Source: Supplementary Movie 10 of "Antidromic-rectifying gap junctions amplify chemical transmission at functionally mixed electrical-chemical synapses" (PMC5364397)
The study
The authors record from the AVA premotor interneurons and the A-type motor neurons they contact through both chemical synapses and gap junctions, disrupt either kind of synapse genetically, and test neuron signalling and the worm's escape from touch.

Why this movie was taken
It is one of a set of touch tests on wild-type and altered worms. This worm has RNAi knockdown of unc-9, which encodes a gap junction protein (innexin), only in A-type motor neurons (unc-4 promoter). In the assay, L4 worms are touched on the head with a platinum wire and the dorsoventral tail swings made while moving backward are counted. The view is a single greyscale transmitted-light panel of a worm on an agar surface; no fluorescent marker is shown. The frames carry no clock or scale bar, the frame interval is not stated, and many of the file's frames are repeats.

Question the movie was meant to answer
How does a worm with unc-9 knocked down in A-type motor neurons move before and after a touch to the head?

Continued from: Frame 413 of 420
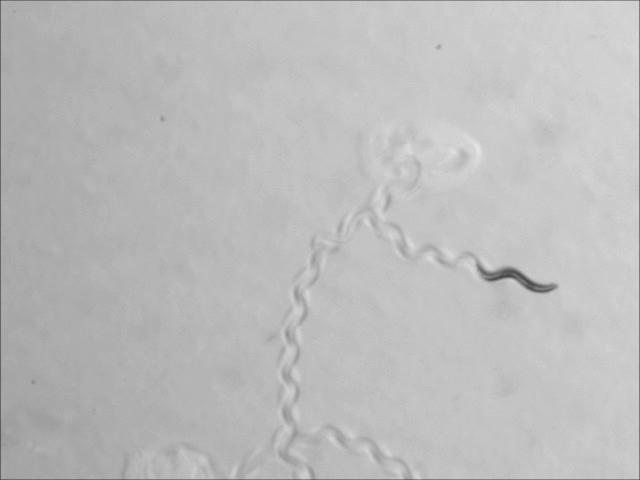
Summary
The worm crawls by alternating dorsal and ventral muscle contraction. From other work, AVB and B-type motor neurons drive forward waves, AVA and A-type neurons backward ones. From frames 62 to 132 the worm crawled forward smoothly: the head started each bend, and the body slid through it until it reached the tail. The wire came down over the head around frame 142. By frame 152 the tail had moved back and formed a new bend, and through frame 202 bends started at the tail and passed headward. The worm backed about three quarters of a body length with about four tail bends, then turned and was crawling forward again by frame 232. It kept crawling forward on the new heading to frame 413, with no kink or relapse into backing. AVA can therefore probably still recruit A-type neurons, through acetylcholine release and any remaining UNC-9 gap junctions.

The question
The movie largely answers how this worm moves. Before touch, it crawls forward with regular waves (frames 62–132). After a probable head touch (frame 142, with contact hidden by the wire), it reverses with coordinated, alternating tail bends (frames 152–202), stops before frame 232, and resumes a forward run. So the knockdown worm can start and carry out backing, but only briefly. In companion movies a wild-type worm backed about 2.2 body lengths with at least six tail bends, and a rescued lgc-46 mutant about 2.5 body lengths; a worm with unc-7 knocked down in AVA, the other side of the same junctions, backed only about 0.8. The difference fits a need for AVA to A-type coupling in sustaining reversals, but these are single worms and touches, with no measure of knockdown.

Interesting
First, the knockdown worm backed at about its own forward pace (0.12 to 0.13 body length per image), whereas the wild-type worm backed about twice as fast as it had crawled forward. Loss of coupling may therefore reduce the vigour of backing as well as its duration. Other work suggests that A-type neurons feed current back through these junctions to strengthen AVA's chemical drive (PMC5780044). Confidence is low to moderate; speed ratios could be scored in many knockdown and control worms.

Second, the reversal ended in an open turn, about a right angle at first, with the later run settling roughly 60 degrees from the original heading. The wild-type companion, after its longer reversal, curled its head onto its body. In other work, omega turns become likelier after longer reversals (PMC3614513), so a weaker turn may follow from shorter backing. Confidence is low; turn angle could be compared at matched reversal lengths.

Third, forward crawling stayed smooth, although innexin mutants in other work kink, and unc-7 mutants regain forward crawling when UNC-7 is restored in cells including AVA (PMC2694797). UNC-9 in A-type neurons may be only partly lost, or kinking may need its loss elsewhere too. The smooth crawling is clear, the cause uncertain; tagged UNC-9 levels and A-type-specific deletion would separate these.

